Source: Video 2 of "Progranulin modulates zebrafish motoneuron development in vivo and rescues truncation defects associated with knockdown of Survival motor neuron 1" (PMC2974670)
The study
The authors use zebrafish embryos to ask what progranulin, a secreted growth factor, does in the developing nervous system, in particular in spinal cord motoneurons. They inject antisense morpholinos against zebrafish progranulin-A (zfPGRN-A) at the 1- to 2-cell stage to block its translation, and examine motoneurons and behaviour.

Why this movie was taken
It is part of a behavioural test of touch response and avoidance swimming. It shows several whole, live embryos injected with zfPGRN-A morpholino, at 48 h post fertilisation according to the caption (the text says 48 h post injection). The on-screen label reads "zfPGRN-A Knockdown". Dose in the methods is 10 ng per embryo; which of the two morpholinos was used here is not stated. Single panel, greyscale, no fluorescent marker. Wild-type embryos of the same age are in a separate movie. No clock or scale bar is visible in the frames supplied, and frame rate is not given.

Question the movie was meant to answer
How do embryos injected with zfPGRN-A morpholino respond to touch, and how, if at all, do they swim afterwards?

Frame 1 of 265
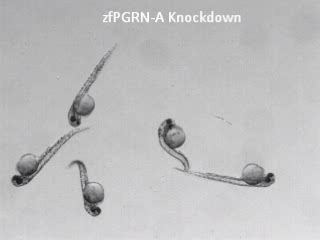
Five zebrafish embryos, each injected with zfPGRN-A morpholino, lie at rest before any touch is evident, and their escape circuit is what the test will probe. In normal embryos of about two days, touch excites Rohon-Beard neurons in the trunk or trigeminal neurons in the head. These drive hindbrain reticulospinal cells, including the Mauthner cell, and spinal interneurons. Motoneurons then carry the command to the segmental muscle, giving a fast bend away followed by left-right alternating tail beats that propel the fish off. Progranulin is secreted, so its loss could impair motoneuron axons, but a failed swim could equally arise in sensory cells, interneurons, muscle or body shape.

The embryos have developed far enough to form pigmented eyes and melanophores along the trunk, consistent with roughly two days. Each still carries a large, rounded yolk, and a slender yolk extension is hard to make out, which may mean some delay or general malformation. Three have fairly straight trunks; one has an S-shaped trunk and another a hooked tail tip. A single frame cannot say whether these bends are fixed deformities or active contractions. If fixed, they would hamper swimming mechanically, whatever the state of the motoneurons.

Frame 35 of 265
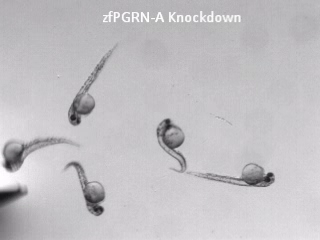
The first embryo probably answers a head touch with a brief muscle contraction, but it makes no escape swim. The probe overlies its head from frame 12 to 26 while the trunk keeps its shape, although skin contact cannot be confirmed from above. At frame 27 a second, faint outline appears in which the front trunk bows out on the side away from the yolk while the yolk shifts toward the probe shaft. By frame 29 the whole body has jumped that way by about a tenth of its length, against the advance of the probe tip. A push would not move or bend the fish like this, so some path from touch, probably trigeminal endings, to motoneurons and muscle seems to work.

The bend is not followed by visible tail beats, though very brief ones could be missed. From frame 33 to 35 the embryo instead lies tilted with its trunk arched and tail tip turned down, displaced by much less than a body length. That slower arch could be a held contraction or simply a rolled body seen from another angle.

The untouched embryos shift only slightly. The S-shaped trunk and the hooked tail persist, so these are resting shapes rather than twitches; whether they are fixed deformities is still open.

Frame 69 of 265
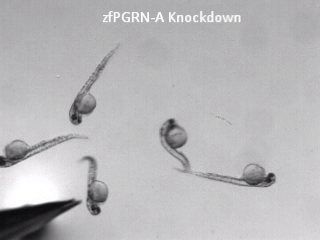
The first embryo settles back into a nearly straight posture without swimming away, so the arch after its touch was temporary and not a fixed deformity. It still holds the arch at frame 41, with the probe out of view, then blurs around frame 46 and is straight by frame 52, its head now at the edge of the field. Muscle relaxation could do this, but the head and trunk also reorient, so the embryo may simply have rolled back onto its side. Its motor output therefore seems limited to the first quick bend, perhaps with a held contraction after it, and nothing resembles sustained alternating tail beats. From frame 52 it lies still.

The hooked-tail embryo pivots slightly between frames 35 and 41 with no probe beside it, probably carried by disturbed water, though a small spontaneous twitch would look similar. Its hook turns with the body, so it is a held posture. The tip points away from the yolk side and is soft in outline, so part of the bend may lie in depth. The probe now lies just short of this embryo, near the head and yolk, with no clear contact or response yet.

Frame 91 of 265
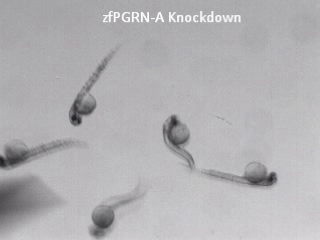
The hooked-tail embryo bends hard and then beats its tail, so its motoneurons can drive trunk muscle strongly, but it does not carry itself away. The probe overlies its head from about frame 74 to 80 with the trunk shape unchanged. At frame 81 the whole body moves at once: one exposure catches the trunk bowed far to one side and, in a second outline, swung over with the head displaced off the tip, as expected of a touch-evoked body bend. By frames 83 to 85 the embryo is clear of the tip with a doubled, blurred tail, and at 87 the probe reaches its head and yolk again while the tail streams out to one side. The abrupt start under the probe makes touch the likely trigger.

The yolk overlies the body axis, so the embryo has rolled and the bends are probably lateral, as in swimming. From frame 89 the doubled tail outlines cross or diverge around the body line, which fits rapid side-to-side beats, although their order cannot be followed. At frame 91 its neighbours blur or shift too, so moving water adds a little. The yolk has moved only about a third of a body length, so the beats yield little thrust. Roll and blur hide whether the hook persists.

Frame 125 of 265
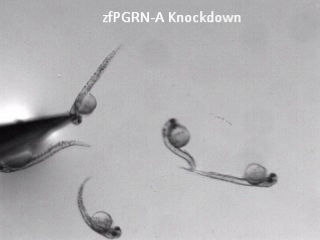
The hooked-tail embryo keeps moving after the probe has left it, so its own motoneurons and muscle are driving much of this, probably in a bout started by the touch. Between frames 91 and 102 its body rolls and its tail sweeps through several positions while the yolk stays almost in place. Crossed outlines of the tail tip at 93 fit side-to-side beats, and at 103 one exposure catches the tail in two widely separated positions during a last swing. By frame 106 it lies still on its side, facing a new direction. Muscle force has therefore turned the fish more than propelled it. Poorly coordinated or weak beats, the large yolk or the bent body could explain that.

At rest it keeps a smooth bow toward the yolk side, where the tip had been hooked away from the yolk before the bout. The bow suits a lasting curvature better than a passing contraction, but the change means that roll or posture decides how much of the bend is seen.

A third, straight-bodied embryo is now tested. The probe reaches the back of its head by frame 118 and is still there at 125, without a visible trunk bend. The first embryo's apparent flattened yolk and stronger curve appear only beside the probe shaft, so they are probably optical distortion.

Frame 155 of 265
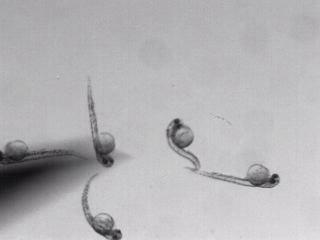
The third embryo makes the clearest forward escape so far, so a path from touch to motoneurons and muscle still works, but it soon stops. Its trunk keeps its shape with the probe at the back of its head through frame 140. At frame 141 the entire body smears into several overlapping outlines, the trunk swinging widely while the head leaves the tip, and it is still blurred at 143. By frame 145 it has gone about half a body length head-first, much farther than the probe tip moved, with a last curve in the tail. The yolk overlies the axis, so this bending is lateral, as in swimming. A flick from the probe could have added to the motion, and true contact time is unknown, so response delay cannot be judged.

By frame 147 to 150 the trunk is straight and the embryo barely advances; by 155 it rests on its side. The active run thus lasts only a few frames. A fixed bend cannot explain this short run. Weak motor drive or muscle, poor balance or yolk drag could.

The first embryo's yolk looks round again once the shaft moves off it, supporting optical distortion. Its tail tip swings aside as the third embryo's head arrives beside it, so its small pivot probably reflects pushed water or contact rather than a response.

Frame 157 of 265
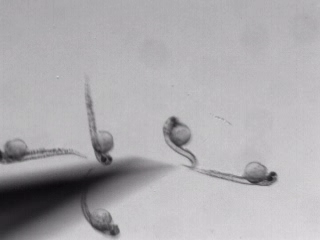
None of the embryos makes a recognisable motor response in this short interval. As the probe swings away from the group tested so far, the embryos drift by about 2 to 3% of a body length in nearly the same direction while keeping their trunk shapes. A loose fragment in the dish does not move with them. A shared drift past a stationary fragment fits water stirred by the probe, rather than a nudged dish or several spinal circuits firing together. It also strengthens the earlier caution that small pivots and blurs in these embryos need not be muscle activity.

The probe tip now lies just short of the place where the tails of the S-shaped embryo and its straighter neighbour meet, and contact is not evident. A touch here would excite Rohon-Beard endings in the tail skin rather than trigeminal endings in the head. In normal larvae, that input typically favours forward swimming. The S-shaped embryo moves as far as its neighbour and keeps both bends, so this shift is passive.

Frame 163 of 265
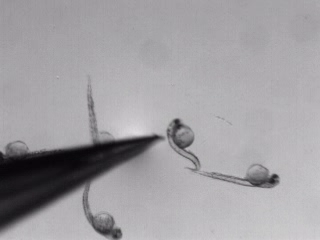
The S-shaped embryo still gives no motor response as the probe leaves its tail region and comes up beside its head and front trunk. Through frame 160 the tip lies close to where its tail meets its neighbour's. Neither trunk bends then or afterwards, but without clear contact this silence cannot be called a failure of Rohon-Beard sensing or of motoneurons. By frame 163 the tip is just short of the head, where a touch would probably recruit trigeminal endings, or Rohon-Beard endings if it landed further back on the trunk.

The embryos now swing back by about as much as they drifted in the last interval, with almost unchanged shapes and spacing, while the loose fragment in the dish again stays where it was. Water pulled along by the moving probe therefore explains these shared shifts better than a nudged dish. The S-shaped embryo keeps both bends through this, further support for a lasting deformity that would hinder swimming even if its circuit fires.

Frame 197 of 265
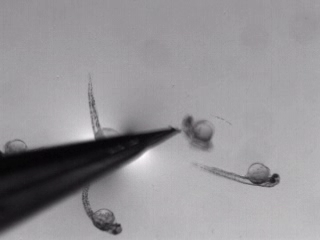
The S-shaped embryo now bends its trunk abruptly, so its motoneurons can probably still make muscle contract, and touch is the likely trigger. The probe tip reaches the back of its head and front trunk by about frame 174, then lies over them and the yolk edge by 191 without any change in posture. By frame 197 the embryo is blurred and has moved off the tip by roughly a quarter of its length, with its trunk and tail gathered close to the yolk. The tip hardly advances and the other embryos barely shift, so a push or nudged dish explains this poorly. Rolling could foreshorten the tail and exaggerate the bend.

The S shape may be the trunk's resting form, but it is not rigid, which softens my earlier view that it would block swimming. Whether alternating beats follow this first bend is not yet visible. Since true contact is uncertain, the quiet period cannot be read as slow sensory conduction.

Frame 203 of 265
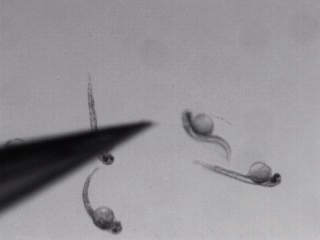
The S-shaped embryo follows its first bend with further trunk and tail movements, so its spinal circuit is probably driving muscle repeatedly rather than producing a single twitch. The tail, gathered against the yolk at frame 197, trails out by 199, blurs into several outlines by 201 and reaches outward in a different curve by 203. Meanwhile the probe backs off and its bright halo disappears, suggesting it has left the water, and the neighbouring embryos keep their posture. Pushing or stirring therefore explains this poorly.

These movements carry the embryo almost nowhere: the yolk stays close to where it was, as in the hooked-tail embryo. Weak or poorly patterned motor output could waste the tail's force, but so could yolk drag, rolling or the abnormal body shape. An S-like curve returns by 203, which fits a flexible resting deformity, although the tail is still blurred. Left-right alternation remains unproven, because images repeat in pairs and may miss fast beats.

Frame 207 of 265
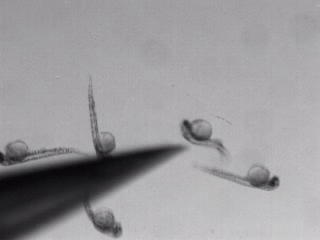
The S-shaped embryo is still moving its tail, now with smaller excursions, so its spinal circuit is probably still driving muscle while the embryo stays almost in place. The outward-curved tail of frame 203 flattens slightly by 205, and by 207 it looks shorter, with a blurred, split-looking tip. The head and yolk shift a little further than those of the other embryos, so the embryo has turned or rolled slightly beyond the shared drift. Roll or stirred water could account for part of this, because the probe sweeps back in between 204 and 207 and every embryo is displaced a little. This is weaker evidence for motor activity than the large tail movements after frame 197.

The probe tip now lies close to this embryo's trunk and its untested neighbour's tail tip. Contact is not evident, and the neighbour keeps its straight posture, so its Rohon-Beard endings may not yet have been stimulated.

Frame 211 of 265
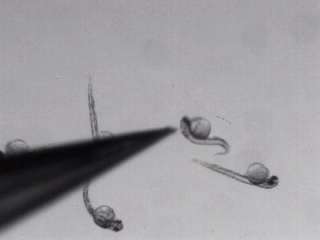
The S-shaped embryo is finishing its bout of movement, its tail returning to a smooth double curve while the body stays in place. The tail, blurred and pointing away from the yolk at frame 207, swings into an outward arc by 209, and by 211 it is sharply resolved with its tip curled back under. Motoneuron drive has probably waned, letting the trunk return to its bent resting form, although a last held contraction could look the same in so few frames. The recurring S after large excursions supports a flexible, lasting deformity.

The neighbours were also blurred at 207 and have sharpened since, so the split-looking tail tip in my last note was probably partly shared motion and is weak evidence of beating.

The probe tip now lies just short of this embryo's head and front trunk, perhaps for a second touch, with no clear contact or new bend. The untested neighbour stays straight.

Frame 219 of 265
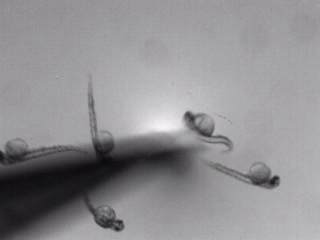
The S-shaped embryo gives no visible escape to what is probably a second touch, holding its double curve while the probe lies against its head. The tip meets the head outline by frame 214, with a bright halo suggesting it has re-entered the water, and stays there through 218. By 219 the probe is sweeping away and the embryo has moved slightly. Its untested neighbour moves a little too, so displaced water or a small push explains this better than motoneuron firing.

Because this embryo bent and thrashed earlier, its silence probably does not reflect a complete loss of motor output. Trigeminal endings may not have been pressed hard enough, or the circuit may be less excitable just after a bout, or its muscle fatigued. A brief twitch between frames could also be missed. If contact was real, touch drives movement inconsistently here.

The neighbour stays straight; its tail tip looks shorter only beside the probe's shadow, so this is probably optical.

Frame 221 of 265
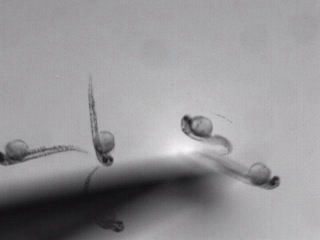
None of the embryos shows a clear motor response here as the probe leaves the S-shaped embryo's head and comes over the tail of its untested neighbour. This is probably the start of a tail touch, which would excite Rohon-Beard endings if the tip reaches the skin. The neighbour's head and yolk stay in place and its trunk remains nearly straight, so its motoneurons have not yet driven a visible bend. Contact is uncertain, and the delay is too short to call this a failed response.

The S-shaped embryo keeps its double curve, while its head and yolk shift slightly. Its tail and the neighbour's both look smeared, but only next to the probe, where the distorted water surface hides detail; a small tail twitch in either embryo cannot be excluded. The embryos farther away hold nearly still, so the shift is local, as expected of water displaced by the probe.

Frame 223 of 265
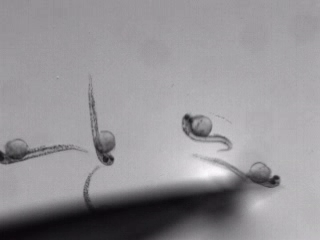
The untested embryo still makes no clear escape movement as the probe moves from its tail to the trunk just behind its yolk. Its head and yolk stay almost in place. A touch here would still recruit Rohon-Beard endings, but contact is not certain, so the lack of response cannot yet be assigned to sensory cells or motoneurons.

Its trunk and tail now look gently bowed, where they seemed nearly straight at frame 221. A weak muscle contraction could do this, but the curve lies along the bright, distorted water surface around the probe, which bent the apparent outline of other embryos earlier, so refraction is at least as likely. If the bow persists once the probe leaves, contraction or a lasting bend becomes more plausible.

The S-shaped embryo's tail is sharp again, in the same double curve with its tip turned under, now that the probe has moved off. Its smear in the last note was therefore probably optical, not a twitch.

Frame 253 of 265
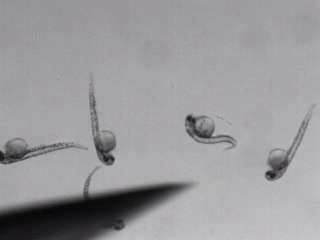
The last untested embryo makes a vigorous body contraction when touched near the head, so its motoneurons and trunk muscle can be recruited, with trigeminal endings the likeliest trigger. The probe lies over its head by frame 228 with no clear new bend through 232. At frame 233 the embryo blurs into several outlines, and from 235 to 238 it is a compact, blurred mass clear of the tip, suggesting a tight bend, although rolling could foreshorten the tail. The tip barely advances and the other embryos hold still, so a push explains this poorly.

At frame 239 the tail reappears on the opposite side from where it began, and by 241 it has swung onward to a new angle, so more than one sweep turns the body before the tail straightens at 243 to 245. The yolk travels at most about 0.4 body length and then partly returns. By 249 the embryo rests on its side, turned by roughly a right angle but only about a fifth of a body length from its start. The initial bend apparently gives way to little sustained swimming, though fast beats could be missed. Its straight resting trunk argues against fixed curvature as the cause; weak or badly patterned motor drive, muscle weakness or yolk drag remain possible. The bow at frame 223 disappears too, so it was probably refraction.

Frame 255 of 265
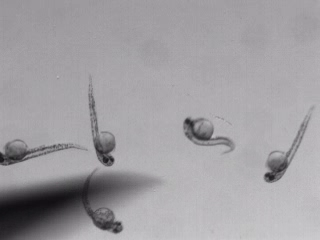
None of the embryos shows a clear motor response as the probe lifts out of focus, and no new touch is evident. The embryos drift slightly the same way, those nearer the last-touched fish moving most, while a loose fragment beside the S-shaped embryo barely moves. Stirred water therefore explains the drift better than motoneuron firing or a nudged dish. The S-shaped embryo blurs a little but keeps its double curve, and the last-touched embryo stays straight, with no sign of a delayed swim.

As the probe's shadow shifts, the hooked-tail embryo becomes visible again, still bowed toward its yolk side long after its thrashing ended. A muscle contraction held that long is unlikely, so this supports a lasting body-axis deformity. Such a bend could add to any motor defect in this embryo, but it cannot account for the poor swimming of its straight-bodied siblings.

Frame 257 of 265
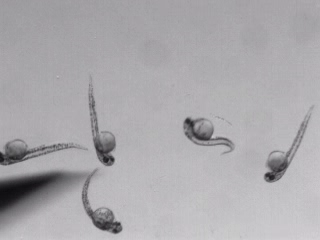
All five embryos stay at rest, with no new touch evident and no delayed bend or swim as the probe withdraws. Quiet spinal circuits are expected without a stimulus, so this pause says nothing further about touch sensing or motor strength. The S-shaped embryo sharpens without changing its double curve, which supports stirred water rather than motoneuron firing as the cause of its blur in the last note.

With the probe's shadow gone from its trunk, the hooked-tail embryo shows its full resting shape: one smooth arc toward the yolk side that continues to the tail tip. Holding this since its bout ended favours a lasting axis curvature, but the sharp terminal hook it had before being touched, turned away from the yolk, is not visible. Rolling or a different posture may have made the tip look sharply bent then. The straight-bodied embryos keep their shapes beside it, so curvature clearly varies between these morpholino-injected siblings.

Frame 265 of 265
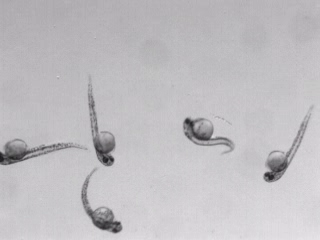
The five embryos stay at rest to the end of the movie, with no delayed swim as the probe leaves the field. Each keeps its trunk shape and place. The once "hooked" embryo holds its smooth arc with the probe entirely gone, so that curve is not produced by the probe's optics and is probably a lasting axis curvature.

Across the movie, four embryos bent vigorously while the probe lay on or at the head, and the first probably gave a single weaker bend. Some route from touch to muscle therefore still works in most, and perhaps all, of them. What is missing is sustained propulsion: bends and thrashing turned the fish, and the best run covered about half a body length.

Weak or poorly patterned motoneuron output would fit, as would faulty interneurons, weak muscle, large yolks or general delay. The straight-bodied embryos show that curvature alone is not enough to explain it. This movie cannot place the defect in motoneurons or exclude nonspecific morpholino effects.

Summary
In normal two-day zebrafish, touch excites trigeminal or Rohon-Beard neurons, which drive hindbrain and spinal circuits. Motoneurons then contract trunk muscle in a fast bend followed by alternating tail beats. Time is given in frames, because the frame rate is unknown.

The five zfPGRN-A morpholino-injected embryos were probed in turn. The first probably made one quick bend (27–29), then lay arched and settled back (33–52). The bowed embryo, initially hook-tailed, bent hard, beat its tail and turned (81–106). A straight-bodied embryo bent and ran forward about half a body length, then stopped (141–155). The S-shaped embryo bent abruptly and kept moving its tail almost in place (195–211), but showed no escape at a probable second touch (214–219). The last, straight-bodied embryo contracted tightly, swept its tail round, turned and came to rest (233–249). All five were quiet to frame 265.

Most embryos, perhaps all, therefore retain some route from touch to muscle, but none showed sustained swimming. Small shared drifts came mainly from stirred water, since a loose fragment in the dish stayed put.

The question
The movie answers this well for the outcome, less well for the cause. Four of five embryos moved vigorously with the probe at the head (81, 141, 195, 233), and the first probably bent briefly (27), so responsiveness was not abolished. Swimming afterwards was brief or absent: the best run ended by about frame 150, the other responders turned or thrashed well within a body length, and all five were still in the field at the end.

The paper's wild-type movie at 48 hpf gives the contrast. All four wild-type embryos swam out of the field: three in the bout begun at their first touch, the fourth after a first run of about a body length and a second touch. Wild-type embryos also lie still for many frames with the probe over the head, so the quiet before each response here is not evidence of slow sensing. The deficit is in sustained propulsion. In the movies of embryos co-injected with morpholino and zebrafish or human progranulin mRNA, some embryos swim much farther, which supports a specific effect, though a few embryos per movie cannot settle it.

True contact, response delay and the full sequence of tail beats cannot be resolved. The movie cannot place the defect in motoneurons rather than interneurons, sensory cells, muscle or body shape. In other work, knockdown of this gene (grna) shortened motor axons and progranulin overexpression rescued them (PMC2954192), so a motoneuron defect is plausible.

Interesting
1. Muscle force mostly turned the embryos instead of propelling them (81–106, 195–207, 233–249). Tail outlines that cross or diverge around the body line in the bowed embryo (89–93) suggest side-to-side beats, so rhythm may be partly kept while thrust is weak. Embryos given zebrafish progranulin mRNA as well also have large, round yolks, yet some swim well, so yolk drag alone is unlikely. Poor propulsion is fairly certain; its cause is not. High-speed video with paired motoneuron and muscle recordings, compared with stage-matched controls, would separate the causes.

2. Body axis varied between siblings: two kept curved trunks at rest (155, 265), while three were nearly straight. The yolks look rounder than in the wild-type movie, where trunks are straight. This probably reflects uneven dose, delay or toxicity, although a progranulin role in axis growth is possible. I am confident of the curves at rest, not their origin; one looked different before and after its bout. Dose series, p53 co-knockdown and genetic mutants would test it.

3. The S-shaped embryo thrashed after one touch but not at a probable second (195–219). A wild-type embryo touched twice swam away at the second touch. Fatigue, a refractory circuit or weak contact could explain the difference. Confidence is low, with one embryo and uncertain contact. Calibrated repeated touches, with calcium imaging of sensory neurons and motoneurons, would show where the response fails.

